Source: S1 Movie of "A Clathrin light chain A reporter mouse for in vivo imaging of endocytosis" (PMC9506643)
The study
The authors used CRISPR/Cas9 to make a knock-in mouse in which eGFP is fused to the C-terminus of endogenous clathrin light chain a (Clta), a component of the clathrin coat, and characterise it as a reporter for clathrin-mediated endocytosis in tissues, cultured cells and living kidney.

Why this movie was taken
It is part of the characterisation of the reporter in primary mouse embryonic fibroblasts isolated from these mice. It shows part of one untreated Clta-eGFP cell plated on a coverslip. The single greyscale channel is Clta-eGFP, imaged by total internal reflection fluorescence (TIRF) microscopy, which excites only a thin layer next to the glass, so signal comes mainly from structures at or near the cell's lower membrane. One frame per second for 3 min; the printed clock runs from 0 to 180 sec. Scale bar 5 µm. A grey square seen in the last frame probably marks a region enlarged in the paper's figure (not stated in the caption); it is an overlay, not part of the cell.

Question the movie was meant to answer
How is Clta-eGFP distributed near the lower membrane of a living fibroblast, and does this distribution change over time, and if so how?

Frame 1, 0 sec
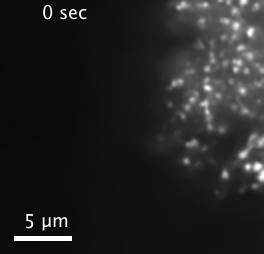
The fibroblast keeps part of its clathrin assembled in discrete structures near the membrane it presses against the glass. Clathrin triskelia, three heavy chains each able to carry a light chain, are recruited from the cytosol by adaptors such as AP2. They polymerise into a lattice as the membrane curves into a pit around cargo receptors. In other cultured cells, dynamin then cuts the neck and Hsc70 with auxilin strips the coat, typically within about 20 seconds to 2 minutes, returning triskelia for reuse. Because eGFP is on endogenous Clta, this recording can test whether the tagged protein joins such turnover: one-second sampling for 3 minutes should catch spots appearing, brightening and vanishing.

At 0 sec, Clta-eGFP marks many separate puncta out to the cell margin, over a weak haze that probably includes unassembled cytosolic triskelia. The puncta differ in brightness, consistent with coats of different sizes or stages, though depth in the evanescent field also matters. Some line up in short chains, perhaps following adhesions or cytoskeletal tracks. Larger, brighter bodies near the lower margin could be clustered pits, flat clathrin plaques or clathrin-bearing endosomes. A single frame cannot separate growing coats from stable or departing ones; their persistence and movement will help.

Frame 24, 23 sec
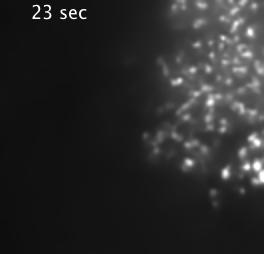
The fibroblast holds much of its clathrin in structures that last tens of seconds, while others turn over around them. A pair near the left margin and the large bodies near the lower margin stay almost in place for all 23 s. More widely, about seven in ten puncta still have a punctum within 0.2 µm of the same place 4 s later, and nearly half do after 23 s. That suits a population rich in plasma-membrane coats: in Swiss 3T3 fibroblasts, pits on the lower membrane last about a minute and plaques longer (PMC2731173). The rest appear, fade or shift, through coat assembly and loss, movement of clathrin-bearing endosomes, or changes of depth in the evanescent field.

In the cell's interior, rows persist while some beads within them shift, merge and separate. They could be coats lined up along adhesions, carriers on a microtubule, or clathrin domains on a tubular endosome. Toward the lower-left margin, where only haze and faint spots were present at 0 s, a short line and then puncta appear within 1–4 s, and clathrin remains there through 23 s. They could be new coats, arriving carriers, or membrane settling closer to the glass. One spot nearby also enlarges and brightens from about 14 s, by growth or by a neighbour joining it.

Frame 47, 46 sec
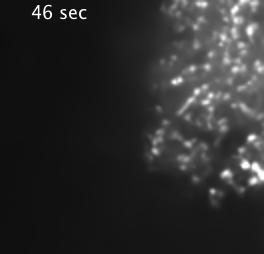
Some clathrin-bearing structures are breaking up and regrouping within tens of seconds, while about half of the puncta present at 23 s still have a punctum in the same place at 46 s. The clearest break-up is the spot near the lower-left margin that had brightened by 23 s. It stays compact and bright to about 31 s, loses about a third of its peak within 2 s, then broadens and gives way to several weaker puncta by 46 s. A single pit uncoating should fade in place, so this looks more like a cluster dispersing or an endosome dividing. Some coat loss or movement away from the glass could add to the dimming.

The straight interior row loosens into separate beads around 31–38 s, then re-forms as a nearly continuous line on the same axis by 42–46 s. Two beads near its inner end keep their places while the line changes, so fixed coats along a lasting track, or fixed domains on a tubule, would both fit. The pair near the left margin has now held for 46 s, as a plaque or docked endosome could. The large bodies stay in their territory but shift against one another, so they are not wholly fixed.

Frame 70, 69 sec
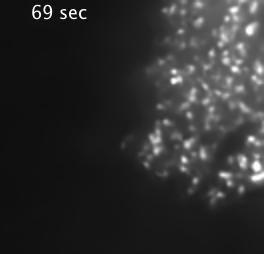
A thin clathrin-bearing line flashes outward from a row whose main beads stay put. At about 50 s the straight interior row reaches toward the lower-left margin and joins the chain of puncta there, but by 52 s the link has broken again. Fainter lines return at 54–56 s, and by 69 s the outer part is mostly separate puncta. Two beads nearer the inner end hold their places until at least 57 s. An extension that comes and goes within 1–2 s is too fast for new pits forming in a row. It fits a tubule or fast carriers passing along a path, or thin membrane dipping in and out of the evanescent field. The shorter row beside it loosens around 58–61 s and partly re-forms at 65 s, so the routes outlast the clathrin on them.

The anchored pair near the left margin persists to 69 s. A new punctum appears beside it by about 58 s and brightens steadily in place to 69 s, consistent with coat assembly, though an arriving carrier is possible. Faint Clta-eGFP spots now lie beyond the earlier lower-left edge, probably because that edge is advancing or settling onto the glass. The large bodies change shape, with one becoming bar-like, so they behave more like endosomes or clusters than rigid plaques.

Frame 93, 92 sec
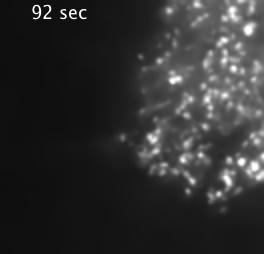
The fibroblast is extending its glass-apposed area along the left margin, and clathrin follows. The inward-curved stretch between the anchored pair and the lower-left lobe had little signal at 69 s. Faint spots and haze reach into it from 73–80 s, a weak outline shows by 84 s, and by 92 s Clta-eGFP lies along a new edge. Actin-driven protrusion is a likely cause, though an existing edge settling into the evanescent field would look similar. A thin streak about 2.5 µm long runs inward from this edge. It shows at full length for about a second at 79 s and again along nearly the same path at 92 s, with only short pieces between. That is too fast for pits forming one by one, and suggests a tubule or carriers reusing a track, or membrane flickering in depth.

The punctum that joined the pair brightens in place until about 90 s, when it nearly matches its neighbours, and has dimmed by 92 s. A rise lasting about 30 s and then a fall resemble a coat that assembles and begins to leave. Both members of the pair stay bright. The shorter interior row tightens at 80–88 s, then loosens again. Near the lower margin, one bar-shaped body turns and brightens from about 84 s, consistent with endosomes regrouping.

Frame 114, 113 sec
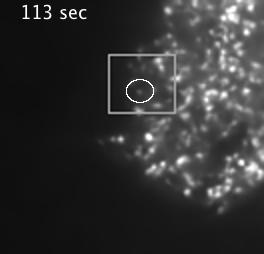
The fibroblast's new left margin is widening as a thin sheet whose clathrin is mostly unassembled. From 99 to 110 s, Clta-eGFP haze fills a rounded area slightly beyond the 92 s edge, with few puncta, probably because cytosolic triskelia enter a fresh protrusion before many coats form there. The streak behind this edge is gone by 96–99 s, as expected of a transient tubule or passing carriers. From 111 s the authors circle a site in this sheet. Only brief, weak spots had flickered within about 0.3 µm of it at 97–110 s, and at 113 s a faint punctum stands there, possibly a nascent pit.

The long-lived group nearby loses members abruptly. Its pair stays bright to 104 s; between 104 and 105 s the outer member drops to near background together with the weaker spot above it, while the inner member hardly changes through 113 s. Two neighbours lost within one second suggest that they left the glass together, perhaps on one endosome or on membrane that lifted, rather than uncoating separately. Near the lower margin, the bar-shaped body opens into a curved string of puncta by 96–102 s, supporting a dividing endosome or a loosening cluster.

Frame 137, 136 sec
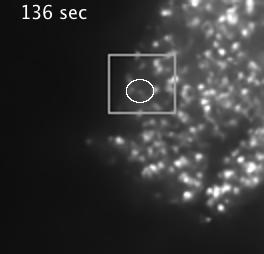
The fibroblast's fresh left sheet shows the growth and sudden loss expected of a clathrin-coated pit. At the circled site, Clta-eGFP stays within about 0.1–0.2 µm of one place from 113 s, roughly doubles above the surrounding haze by 126–133 s, then drops within about 3 s and is nearly gone by 136 s. The visible event lasts about 22 s, short beside the roughly one-minute mean for pits in Swiss 3T3 fibroblasts (PMC2731173), though its faint start may be missed. Scission and uncoating are a likely cause of the loss. A short-lived abortive coat, or departure from the evanescent field, would look alike without cargo or dynamin markers. A second punctum deeper in the sheet brightens at 122–124 s and fades by 130 s.

A weaker neighbour shows again beside the surviving member of the long-lived group at 121 and 132 s, so that site can be reoccupied. The compact spot in the lower-left lobe stays bright to about 132 s, then loses nearly half its brightness within 2 s amid weaker puncta. The hook-shaped interior chain holds to 132 s, then its arch loosens, while a thin tail runs from its lower end at 132–136 s, probably a tubule. Small Clta-eGFP spots also appear farther out at the lower-left tip and lower margin, probably in local protrusions.

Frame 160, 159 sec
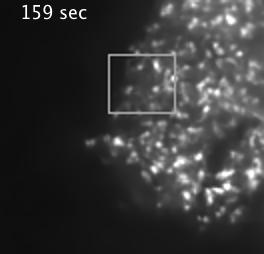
The fibroblast's fresh left sheet now carries clathrin assembled in several discrete structures rather than mostly as haze. By 139–141 s one punctum at the edge, one farther inward and others nearby are distinct, and the edge and inward ones keep their places to 159 s while fluctuating in brightness, consistent with coats on new membrane. The circled site beside them stays empty after 137 s, which fits complete loss of that coat. At the lower-left tip, a spot barely visible at 136 s brightens nearly in place to about 156 s, a candidate for a growing coat, though membrane settling closer to the glass could contribute. Puncta also spread along the lower margin from about 148 s.

Deeper in, some clathrin-bearing membrane remodels faster. The compact spot in the lower-left lobe recovers at about 140 s, then is largely lost by 152 s. The hook's tail fades by about 148 s, and another thin streak shows clearly at 151 s but has largely broken up by 155 s, as a transient tubule might. A long diagonal row becomes clearer from 148 to 159 s, and several large bodies near the lower margin become rod-like, probably through endosomal stretching or regrouping.

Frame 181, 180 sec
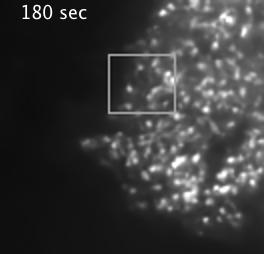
The fibroblast is extending another stretch of glass-apposed membrane, and clathrin again arrives mainly as haze before lasting puncta. Between the lower-left lobe and lower margin, faint Clta-eGFP spreads outward at 159–164 s, a weak spot shows by 165–166 s, and several spots stand out by 169–171 s and remain to 180 s, some shifting or smearing. Coat assembly after protrusion would explain this order, although settling membrane or arriving carriers could too.

In the older left sheet, the edge punctum stays nearly in place, dimming around 163–171 s and then brightening to about twice that level by 177–180 s, as a persistent coat or a site reused by successive coats might. The inward punctum also holds its position to 180 s, while an arc of Clta-eGFP extends from it from 162 s; a fixed coat with a tubule or carriers passing close by would fit, as would a domain on one endosome. The lower-left tip spot broadens outward with the edge, so protrusion or settling may explain much of its brightening.

Near the lower margin, rod-like bodies join into one bar by 166 s, then partly separate by 180 s, while a bright pair nearby persists. Clathrin thus stays abundant and punctate to the end, its pattern continually remodelled.

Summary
The fibroblast continually moves clathrin between unassembled triskelia, plasma-membrane coats and, probably, endosomes. At 0 s, Clta-eGFP already marks many puncta over a weak haze. Turnover is gradual for much of the population: about seven in ten puncta still have a punctum in the same place 4 s later, and only about one in eight after a minute. A smaller part changes within seconds, as thin lines flash at about 50, 79, 92 and 151 s and large bodies near the lower margin split and regroup. A group near the left margin stays almost in place to 104 s, then loses two members within a second, yet its site is still occupied at 180 s.

Meanwhile the cell's glass-apposed area in view grows steadily, by three quarters or more in 3 min, with edges moving roughly 4–6 µm at the lower-left lobe. This probably reflects actin-driven protrusion, though membrane settling onto the glass could contribute. In the new left sheet, the circled punctum gives the clearest coat-like event: it appears at about 113 s, roughly doubles in place by 126–133 s, and is nearly gone by 136 s. Several other puncta are distinct there by 139–141 s. Clathrin remains abundant to the end.

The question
Clta-eGFP lies in many separate puncta of varied brightness, with short rows, larger bodies and a diffuse haze. This distribution changes continually: puncta appear, brighten, fade, move, merge and split, lines form and break, and labelled structures spread into newly glass-apposed margins. The 0, 46, 92, 136 and 180 s frames show this, and the frames between them show how fast it happens.

The movie clearly answers where the protein is and that its pattern is dynamic. It answers only partly how. The circled punctum shows growth in place and abrupt loss, as a coated pit would, but TIRF of Clta alone cannot reliably separate scission and uncoating from vertical movement, or pits from endosomes, and no internalised cargo is seen. Endocytosis itself is therefore strongly suggested at that site, not demonstrated.

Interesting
First, the circled punctum (113–136 s) grows for about 20 s and is lost in about 3 s. In Swiss 3T3 fibroblasts, pits last about a minute on average, 62–64 s with a spread of 16–24 s (PMC2731173), so this is a short event, or its faint start was missed. I am confident of the rise and loss, less sure of scission. Dynamin or auxilin bursts, AP2 and a pH-sensitive cargo would test it.

Second, newly glass-apposed regions hold much haze and few lasting puncta at first (left sheet, 99–110 s; lower-left stretch, 159–164 s), then more puncta. Coat nucleation may lag behind protrusion. I am only moderately sure of the order, because faint spots already lined the left edge before 99 s. Imaging Clta with AP2 and a membrane marker, with and without Arp2/3 inhibition, would test it.

Third, clathrin forms transient lines, one seen at full length for only about a second at 79 s and again along nearly the same path at 92 s. These could be endosomal tubules, carriers on microtubules, or membrane flickering in depth. I am confident of the lines but not their identity. Labelled transferrin, endosomal markers and nocodazole would help.

Fourth, one left-margin site stays occupied for 180 s while its spots vary. It could be a plaque or hotspot exchanging coats, or a docked endosome. I am fairly sure of the persistence only. AP2 and adhesion markers, FRAP and dynamin inhibition could distinguish these.

